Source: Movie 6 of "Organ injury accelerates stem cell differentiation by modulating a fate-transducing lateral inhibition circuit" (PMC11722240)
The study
The authors film the midgut of living, feeding adult female flies through a window in the dorsal cuticle, comparing healthy guts with guts injured by feeding bleomycin, and measure Notch signalling in single cells.

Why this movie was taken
It is a close-up of one cell from a wide-field movie, probably of a bleomycin-fed gut. NRE-GAL4, which responds to Notch activity, drives UAS-TransTimer: a fast-folding, short-lived GFP (half-life about 2 h; current activity) and a slow-folding, long-lived RFP (half-life about 20 h; recent activity). Left panel: GFP green, RFP magenta. Middle: GFP alone, inverted gray. Right: RFP alone, inverted gray. Each frame is a projected z-stack, 7.5 min apart; the printed clock runs from 1.000 to 20.500 h. Scale bar 5 µm.

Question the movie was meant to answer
How do the GFP and RFP signals of a single cell behave over the imaging period?

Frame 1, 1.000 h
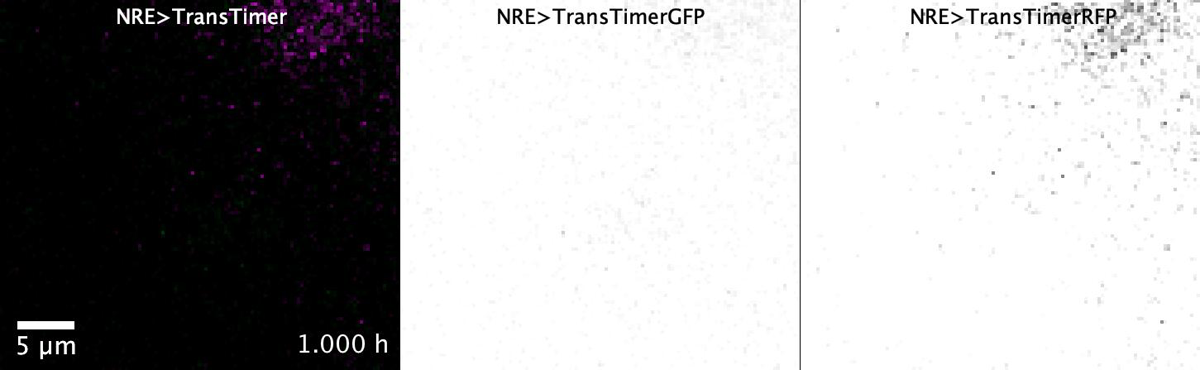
The adult fly midgut renews itself from intestinal stem cells scattered along the base of its epithelium. From other work, a stem cell's daughters can signal to each other: Delta on one activates Notch on its neighbour, and strong, sustained Notch activity commits that neighbour as an enteroblast, which matures into an absorptive enterocyte. Bleomycin, almost certainly fed to this fly, damages enterocytes and raises demand for replacements. Here Notch activity drives GAL4, which makes TransTimer. One transcript yields both proteins, and the published reporters carry a nuclear localisation signal (PMC6660218), so a reporting cell should brighten most over its nucleus. GFP folds fast and is lost within hours, so it follows current signalling, while RFP matures slowly and persists for about a day, so it records recent signalling. Both lag Notch itself, because GAL4 must be made first. The movie asks whether one cell turns Notch on, holds it or lets it fall.

At 1 h the cell to be followed has no detectable Notch history: the middle of the field holds only isolated RFP specks, probably detector noise, and a GFP haze too faint to call a signal. It could be an undifferentiated stem-like cell, but an unlabelled cell cannot be identified here. A diffuse RFP haze lies at the upper edge. It lacks the compact nucleus expected of a reporting cell, so it may be an out-of-focus neighbour or gut autofluorescence, and no signalling history can be read from it.

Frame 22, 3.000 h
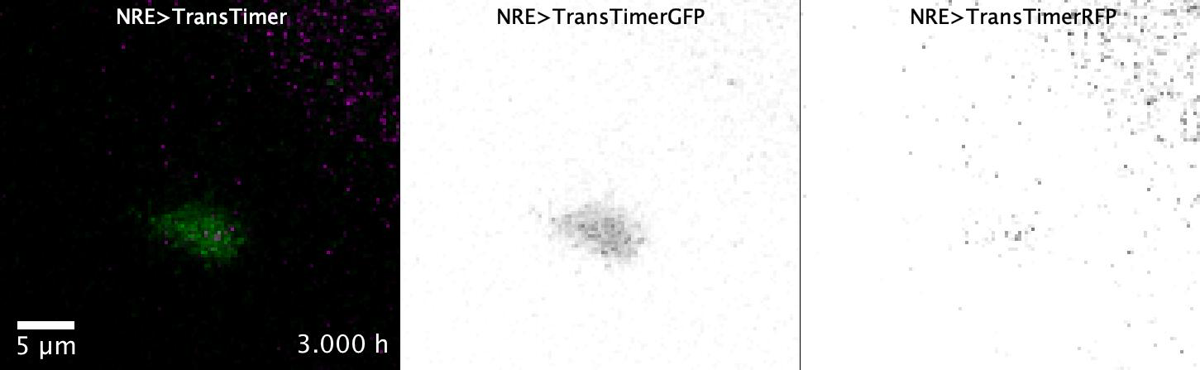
The cell has begun reporting Notch activity, apparently for the first time in its recent history. GFP is recognisable by 1.25 h and climbs through 3 h, filling a small cell about 8 µm long, a size that fits a progenitor rather than a large enterocyte. The faint haze at 1 h lay where this cell now shines, so it was probably the start of the rise.

RFP stays near background until a few specks gather inside the cell at 3 h, perhaps the first slow-folding molecules maturing. A cell with an older Notch history drifting into view should have brought RFP with it, so new synthesis is the better reading.

Notch itself probably switched on earlier, before GAL4 and then GFP built up. Because GFP takes hours to reach a balance between synthesis and loss, its climb could reflect steady signalling as well as strengthening signalling. Commitment to enteroblast fate cannot yet be judged.

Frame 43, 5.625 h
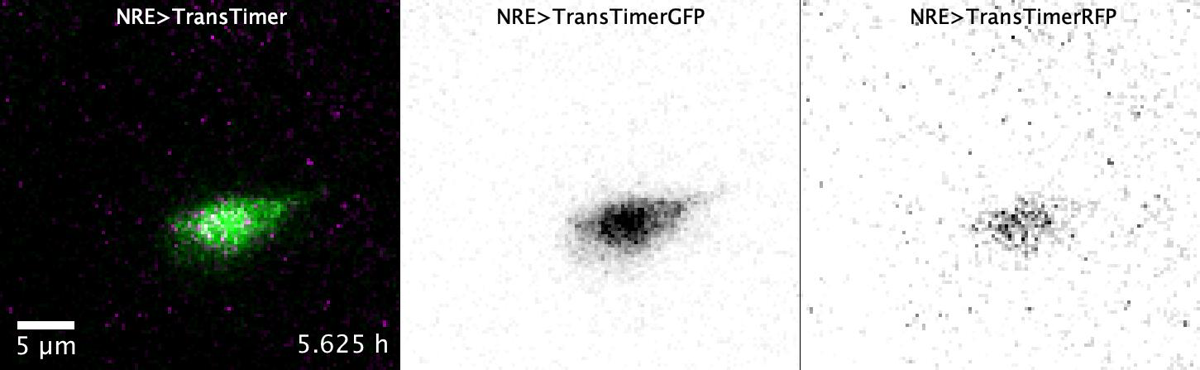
The cell is still making new reporter, so its Notch response is continuing rather than ending as a brief pulse. GFP brightens through the whole interval, and RFP builds from the first specks near 3 h into a clear signal inside the same cell, distinct by about 4.4 h. GFP first became detectable nearly two hours before RFP did, which fits slow RFP maturation after a fresh onset and strengthens the earlier reading.

More than four hours after GFP appeared, about two of its half-lives, constant synthesis should be nearing balance. The continued strong rise therefore suggests increasing synthesis, from accumulating GAL4, stronger Notch activity or both. In other live midgut movies, cells also take several hours to climb from a stem-like to an enteroblast level of Notch activity (PMC6277200).

The cell appears twice at 3.75 h, as two equal bodies about 7 µm apart, but it is single again at 3.875 h and only smeared into overlapping lobes at 4.0 h. A division would leave two lasting daughters, so this is almost certainly the gut moving while the stack was taken. The cell's rounder shape near 3.9 h may come from the same movement. It then elongates and by 5.6 h extends a thin tapered process. Progenitors elsewhere in the fly gut can be protrusive and motile, so this is probably active remodelling, though gut movement could contribute.

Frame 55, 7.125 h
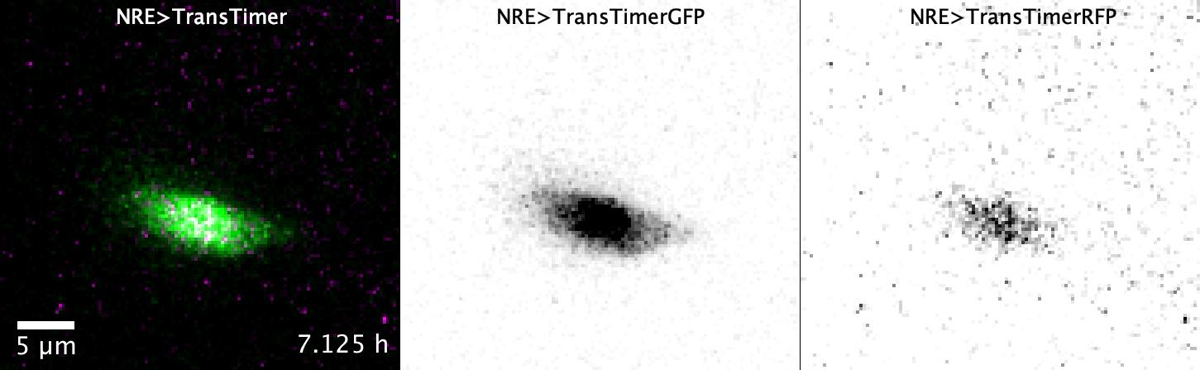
The cell is still actively making reporter, so its Notch response has now been sustained for about six hours since GFP first appeared. Had synthesis stopped at 5.6 h, about 40% of the GFP should have been lost by now; instead its bright core is larger and denser. The rise is uneven: GFP over the core dips slightly when the cell broadens near 6.4 h and recovers as it narrows, which probably reflects shape or depth rather than a brief lapse in signalling. RFP over the core grows by about half, as expected when slow-folding protein made over the previous hours keeps maturing and is hardly lost.

The cell's thin process is hidden at 6.1 h but visible again at 6.25 and 6.6 h, so it persists rather than being withdrawn for good. By 7.1 h the cell has stretched along a tilted axis with tapered ends. Such reshaping fits a flexible progenitor probing its surroundings, though tissue movement could turn it too. It has neither divided nor clearly enlarged toward an enterocyte, and persistent signalling favours, without proving, enteroblast commitment.

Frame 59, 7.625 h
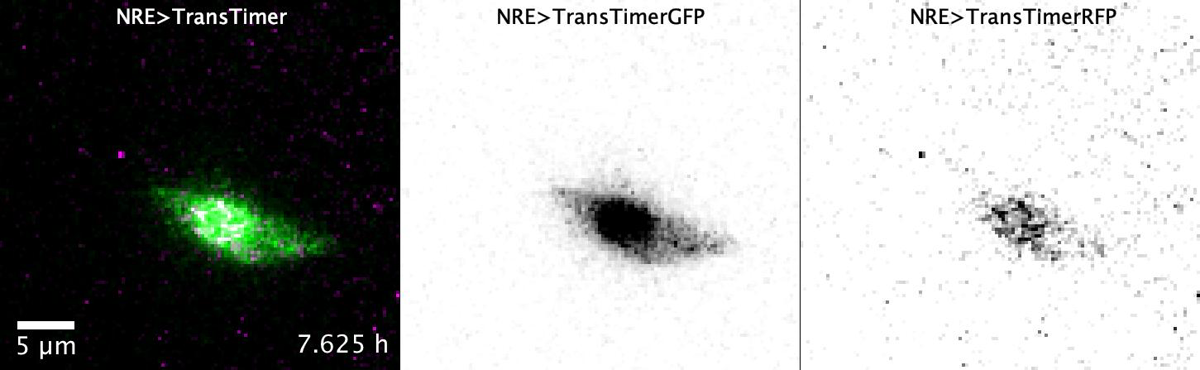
The cell is remodelling its ends while its Notch reporter keeps building. By 7.25 h it reaches farther at one end, and by 7.5 h that extension has become a broader arm of GFP-filled cytoplasm, still present at 7.625 h. The opposite end is blunt near 7.4 h, then narrows to a fine point. The cell body shifts by about 2 µm, which gut movement could explain, but the arm also lengthens relative to the body, so displacement alone is not enough. Actin-driven probing along the epithelial base is a plausible cause, though these reporters do not show actin.

GFP becomes concentrated in a compact core about 5 µm across, probably the nucleus, because the reporters carry a nuclear localisation signal, although thickness could add to it. RFP specks reach into the arm. Both signals edge up by roughly 10-20% over the whole cell, where half an hour without synthesis would have removed about 16% of GFP. Production is therefore probably continuing.

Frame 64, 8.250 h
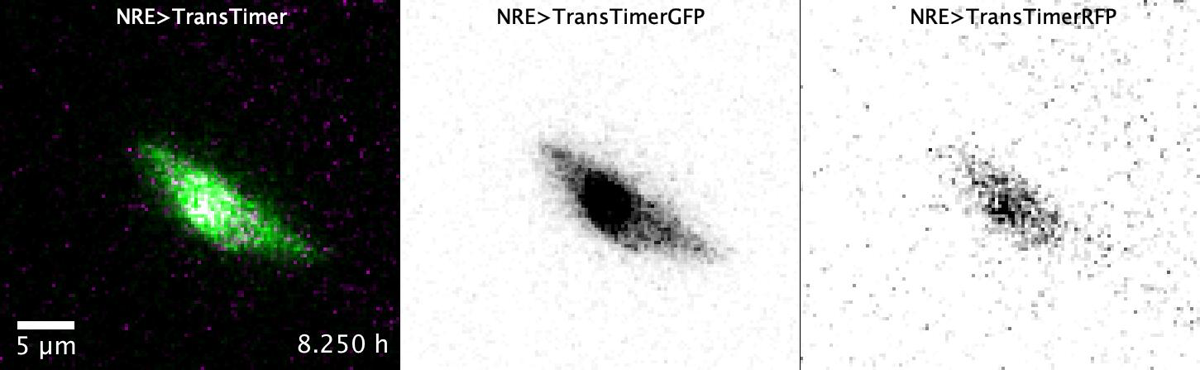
The cell settles from a lopsided shape with one broad arm into a two-ended spindle, while its Notch reporter stays high. By 7.75 h the end that had been a fine point fills with GFP-bearing cytoplasm and reaches farther. Over the next half hour the long axis tilts by roughly 10-15° and the older arm tapers, leaving the cell about 19 µm tip to tip, up from about 17 µm. Gut movement could rotate the cell, but filling one end while reshaping the other points to remodelling by the cell itself.

The dense GFP core keeps its compact outline as the cytoplasm changes around it, which favours the nucleus, though thickness could still contribute. The core is saturated on display, but GFP summed over the whole cell rises by about a tenth, where stopped synthesis would have cost about 20%. Continuing production is therefore likely. RFP grows by about a fifth as earlier output matures and accumulates, and the cell has not divided.

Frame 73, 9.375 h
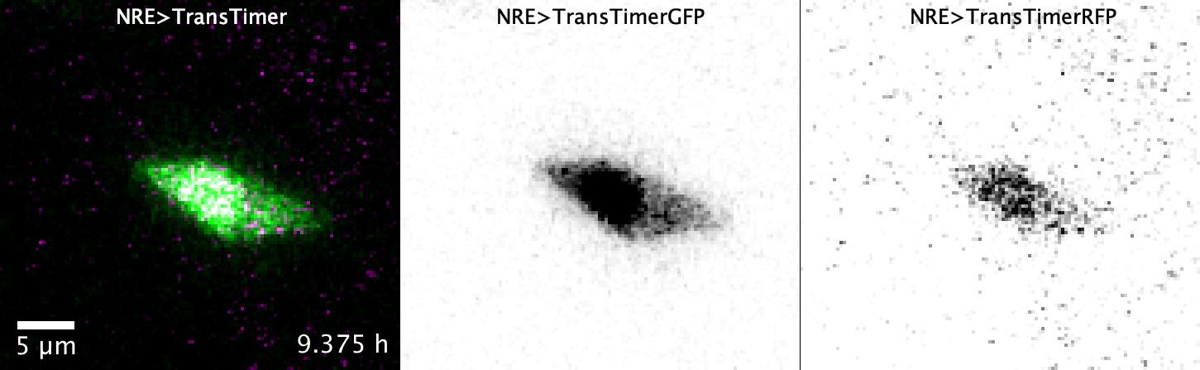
The cell is almost certainly still making reporter, so its Notch response now extends about eight hours beyond the first GFP. Had synthesis stopped at 8.25 h, roughly a third of the GFP should have gone by 9.375 h. Instead, the saturated core spreads from about 5 to 6 µm along the cell, mostly by 8.9 h, and the surrounding cytoplasm, which is not saturated, does not dim. The core's edge partly marks where GFP saturates the display, so its spread does not by itself mean a larger nucleus or a stronger Notch signal.

RFP grows by about a third across the body. Slow maturation and a half-life of about a day make it accumulate while synthesis goes on, so this gain supports prolonged output.

The cell remains a two-ended spindle while its axis turns by another 10-15°, shortening slightly as one arm broadens. Tissue movement could turn it, but the changing arm suggests continued remodelling. It has not divided, and prolonged signalling further favours enteroblast commitment.

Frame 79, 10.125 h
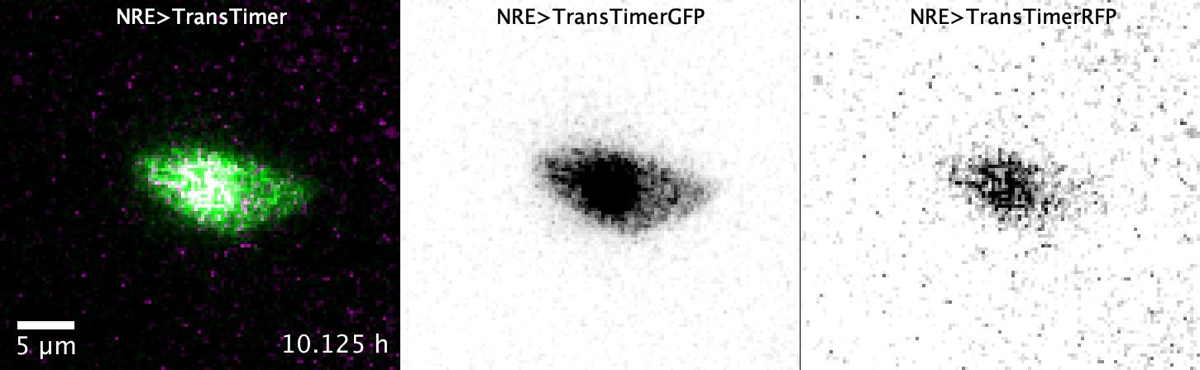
The cell relaxes from a narrow spindle into a broader, lens-shaped body while keeping its Notch reporter high. It widens from roughly 6 to 7-8 µm around the middle, mostly by 9.9 h, and shortens slightly, with blunter flanks and one end still tapering to a point. Widening with shortening is more likely redistribution of cytoplasm than growth toward an enterocyte, though flattening or tilting in the gut wall could also contribute.

The dense GFP core changes from a slanted oval to a rounder patch about 5-6 µm across, and its edge now stands out from the dimmer cytoplasm. A nucleus rounding up as the cell widens would look like this, although display saturation still blurs its true edge.

Stopped synthesis would have removed about 23% of GFP, yet the broadened cytoplasm shows no consistent fading, so production probably continues. RFP gains only about a tenth, less than in the previous hour, and the cell has not divided.

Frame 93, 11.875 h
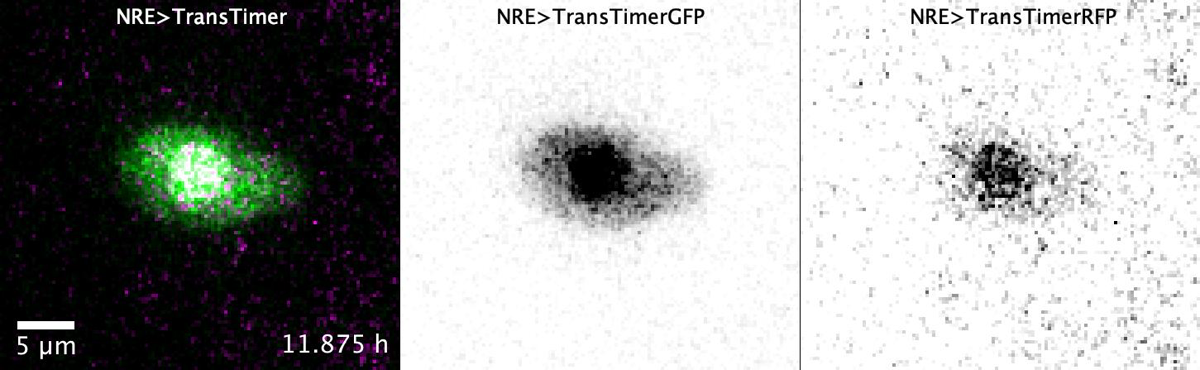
The cell spreads while keeping its Notch reporter high. It widens from roughly 7-8 to about 9 µm with its length near 16 µm, so one end becomes broad and rounded while the other keeps a blunt taper. Because it no longer shortens as it widens, simple redistribution explains less than before. Flattening against the gut wall is probable, and early growth toward an enterocyte is possible but unproven from a projection.

The cytoplasm around the core pales unevenly, most clearly by 11.6 h, as flattening would thin it, though a modest drop in GFP synthesis could contribute. A complete stop at 10.125 h would have cost about 45% of GFP, yet the core, now round and about 5 µm across, stays saturated, so production probably continues at a similar or slightly lower rate.

RFP now gathers over the same core, which strengthens the nuclear reading, since both reporters carry a nuclear localisation signal. RFP over the core no longer rises, and the whole cell gains at most about a tenth. With such slow loss, steady output should keep adding RFP, so Notch output may already be past its peak, although some RFP saturation in the core could hide a gain. The cell has not divided.

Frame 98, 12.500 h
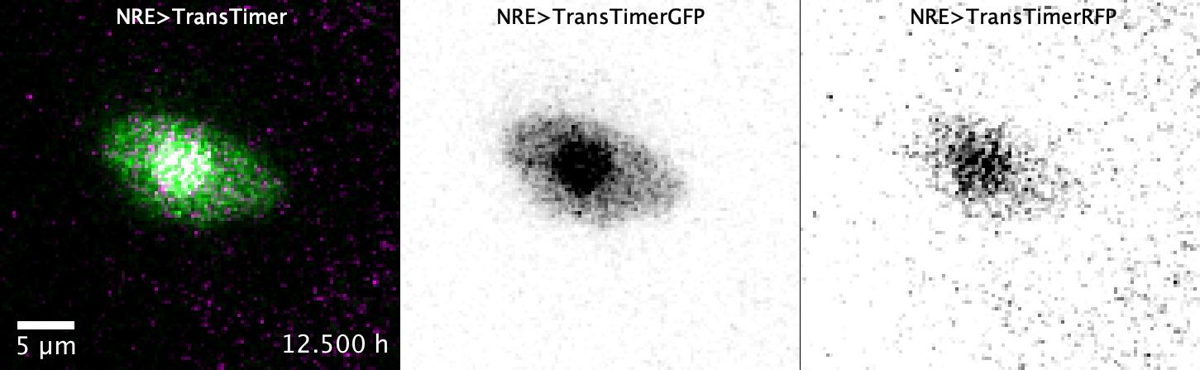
The cell evens out from a teardrop into a tilted oval while its Notch reporter stays high. Its tapered end broadens at 12.0 h, narrows again at 12.125 h, then fills with cytoplasm by 12.375 h, as the long axis turns by roughly 10-15°. Length stays near 16 µm and width near 8-9 µm, so the cell is redistributing cytoplasm rather than growing, and my suggestion of early enterocyte growth gains no support. Gut movement could account for the turn, but less easily for one end filling out.

The GFP core stays compact, about 5 µm across, through this reshaping, and RFP remains concentrated over it. That further favours the nuclear region, though a thick cell centre would look similar.

The cytoplasm pales a little at the refilled end, probably because it is spread over a wider area. Stopped synthesis would cost only about 20% of GFP in this time, which the saturated core could hide, so this interval alone cannot show whether Notch activity is steady or starting to fall. RFP shows no clear gain.

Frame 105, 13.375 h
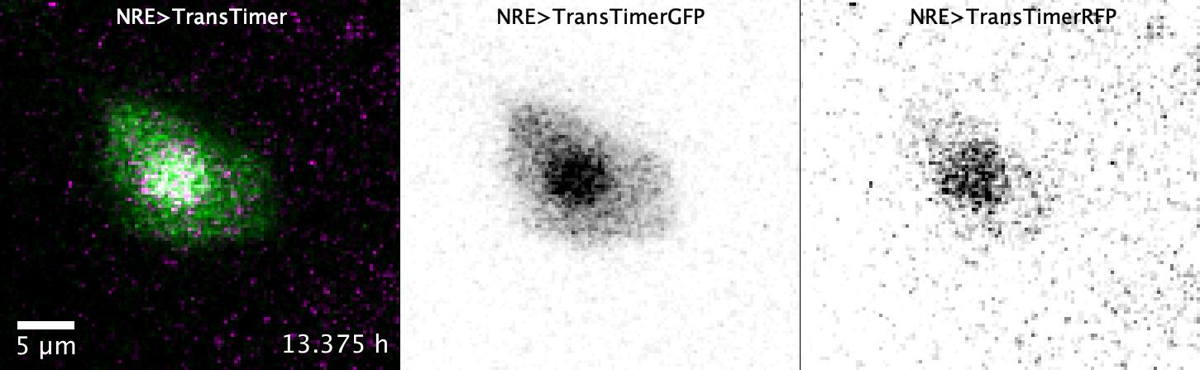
The cell spreads again, from a tilted oval into a broad, kite-shaped body, and GFP over its core starts to fade. One end first tapers, near 12.75 h. Mostly between 12.9 and 13.1 h, the opposite flank then fills out, widening the cell from roughly 8-9 to 10-11 µm with no clear loss of length. The cytoplasm pales as its footprint grows by about a fifth, so flattening or tilting against the gut wall is likelier than new volume, although early enterocyte growth is not excluded.

The GFP core stays round and about 5 µm across while the outline changes, which again favours the nucleus. Its saturated part shrinks from most of the core to less than half, with only a partial recovery at 13.25 h. RFP over the same place also weakens slightly, and GFP summed over the whole cell holds level, so thinning explains much of this fade, and a fall in Notch output is only a possibility. Stopped synthesis would have cost about 26%, which the level total argues against. The cell has not divided.

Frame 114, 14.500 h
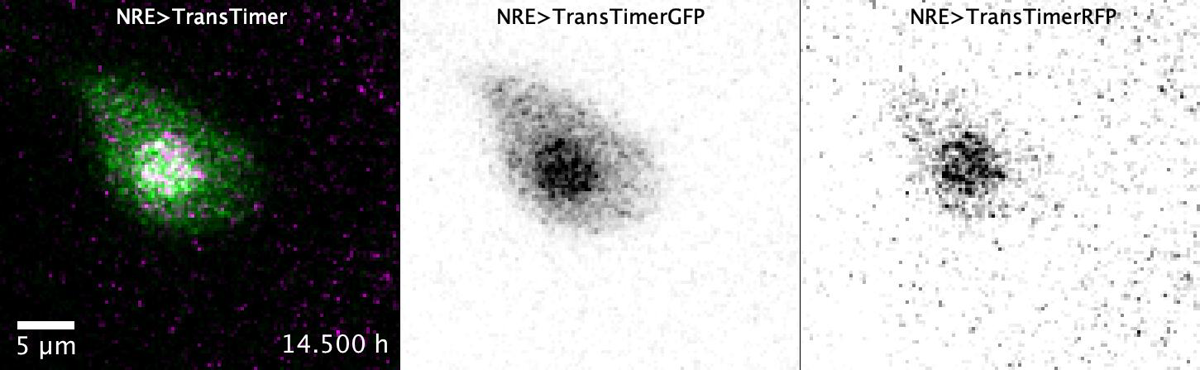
The cell draws its broad, kite-shaped body into a teardrop while still producing Notch reporter. One end reaches from roughly 8-9 to 10-11 µm beyond the dense core, mostly by 13.75 h, and then keeps its tapered extension, while the opposite end stays broad and rounded. Because the tip moves away from the core, drift of the gut alone cannot explain it. A progenitor extending along the epithelial base is the likelier cause, though tilting in the projection could contribute. The cell has not divided.

GFP over the core keeps paling, with pauses rather than real recovery, and is about a tenth lower on display at 14.5 h than at 13.375 h. Saturation makes that an underestimate. RFP over the core stays level, so thinning or depth alone is a poor explanation, and GFP summed over the whole cell begins to slip after about 14.1 h. A full stop would have cost about 32%, so Notch output is probably starting to decline gently while synthesis continues. RFP also reaches into the extension.

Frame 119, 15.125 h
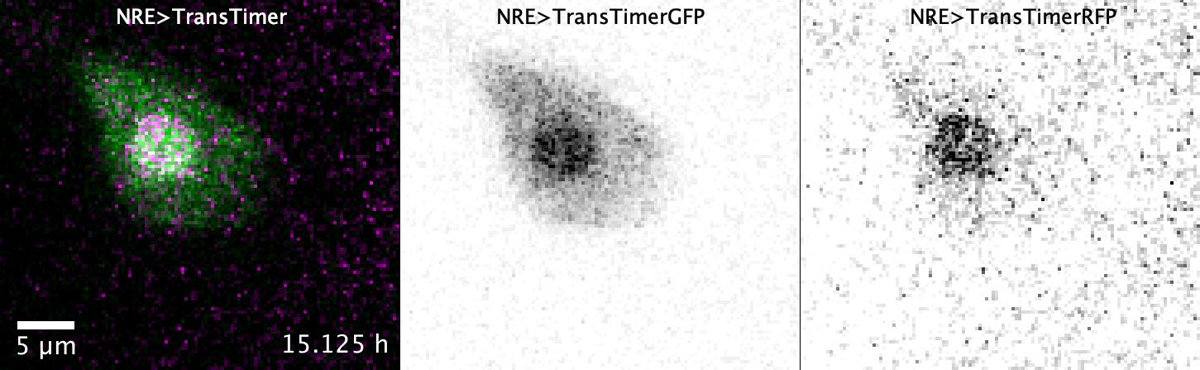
The cell keeps its teardrop form while its broad end repeatedly spreads and draws in. Cytoplasm reaches about 7 µm past the dense core at 14.625 h, draws in to about 5 µm by 14.75 h, then spreads unevenly back to nearly 7 µm by 15.125 h. The tapered end also blunts and sharpens, yet finishes about as far from the core as it began. Such quick reversals fit flexing or tilting with gut movement at least as well as crawling, so there is no sign of sustained advance or enterocyte growth.

The core, 5-6 µm across, stays round and more sharply edged than the cytoplasm in both reporters, strengthening the nuclear reading.

GFP over the core slips by nearly another tenth, flickering at 14.75 h but not recovering, while RFP there holds within its noise. GFP summed over the whole cell is nearly level, however. Stopped synthesis would cost about 20%, so a slow decline with continuing synthesis fits best, and the shift from GFP toward RFP over the nucleus is small but consistent with the previous hour.

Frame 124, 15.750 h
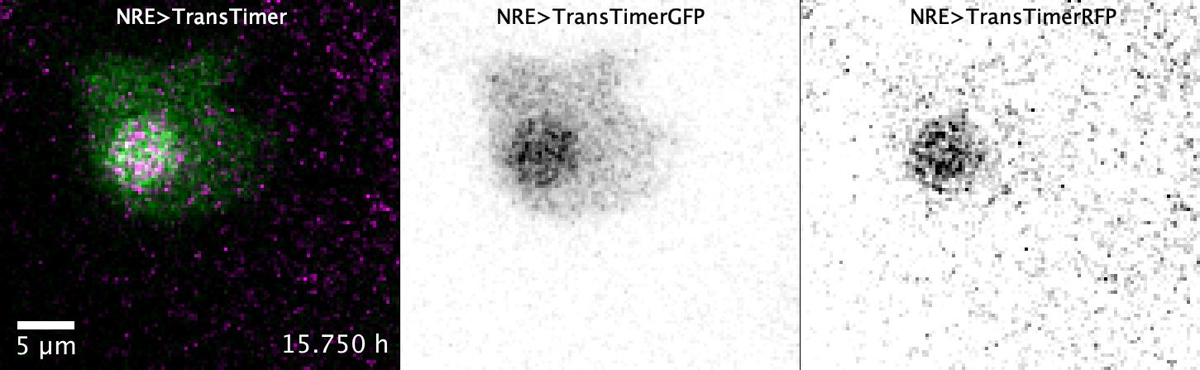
The cell pushes out a second arm beside its tapered one, turning the teardrop into a forked, irregular shape within about 15 minutes. The flank between the old arm and the broad end bulges faintly at 15.5 h, more clearly at 15.625 h, and by 15.75 h a GFP-filled lobe reaches about 10 µm from the core. Drift of the gut cannot create a new lobe, so renewed probing by a flexible progenitor is likely, although tilting could bring a hidden part of the cell into view.

The core also shifts about 2 µm away from the broad end, whose outer edge hardly moves. A nucleus moving inside reshaping cytoplasm would look like this, further supporting the nuclear reading.

GFP over the core falls by about another tenth, flaring briefly at 15.5 h and palest in the last two frames, while RFP there is unchanged. Thinning or depth should dim both, so this growing imbalance makes a decline in Notch output probable. Stopped synthesis would have cost about 20%, so some production probably continues.

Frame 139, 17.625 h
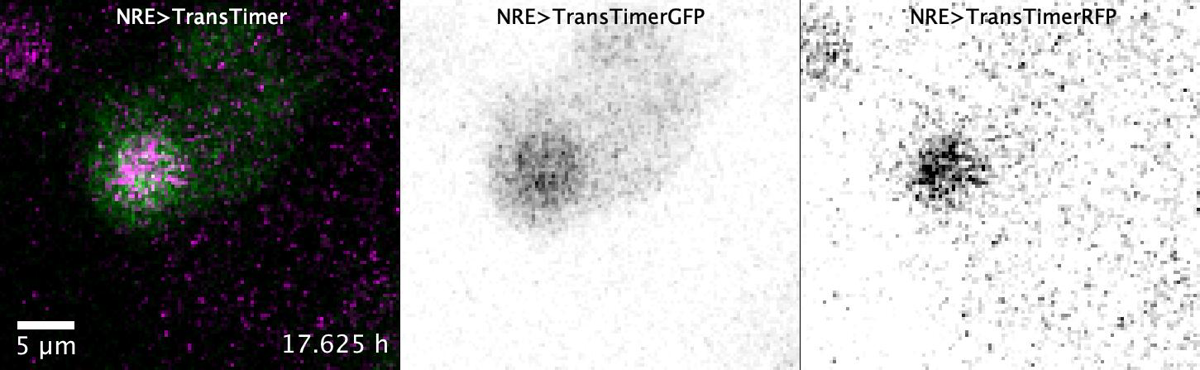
The cell keeps lowering its Notch output while spreading out. GFP over the core falls by about a third through this interval, most steeply between 15.9 and 16.3 h, while RFP there flickers and loses only about half as much in proportion. Flattening should dilute both reporters, so this imbalance supports reduced GFP synthesis. A complete stop would have cost about 48%, so a partial decline is likelier than a stop, and depth could still contribute.

The second arm lengthens and broadens. Cytoplasm fills the gap between it and the broad end by about 16.6 h, and the older arm shrinks by 17.6 h. The farthest edge reaches about 18 µm from the core, up from 10, and the core widens from about 6 to 7 µm. Early enterocyte growth, with an enlarging nucleus, is now more plausible than I judged earlier, although flattening or an overlapping faint neighbour could mimic it.

An RFP-bearing neighbour with little GFP enters view, probably a cell whose signalling has already quietened.

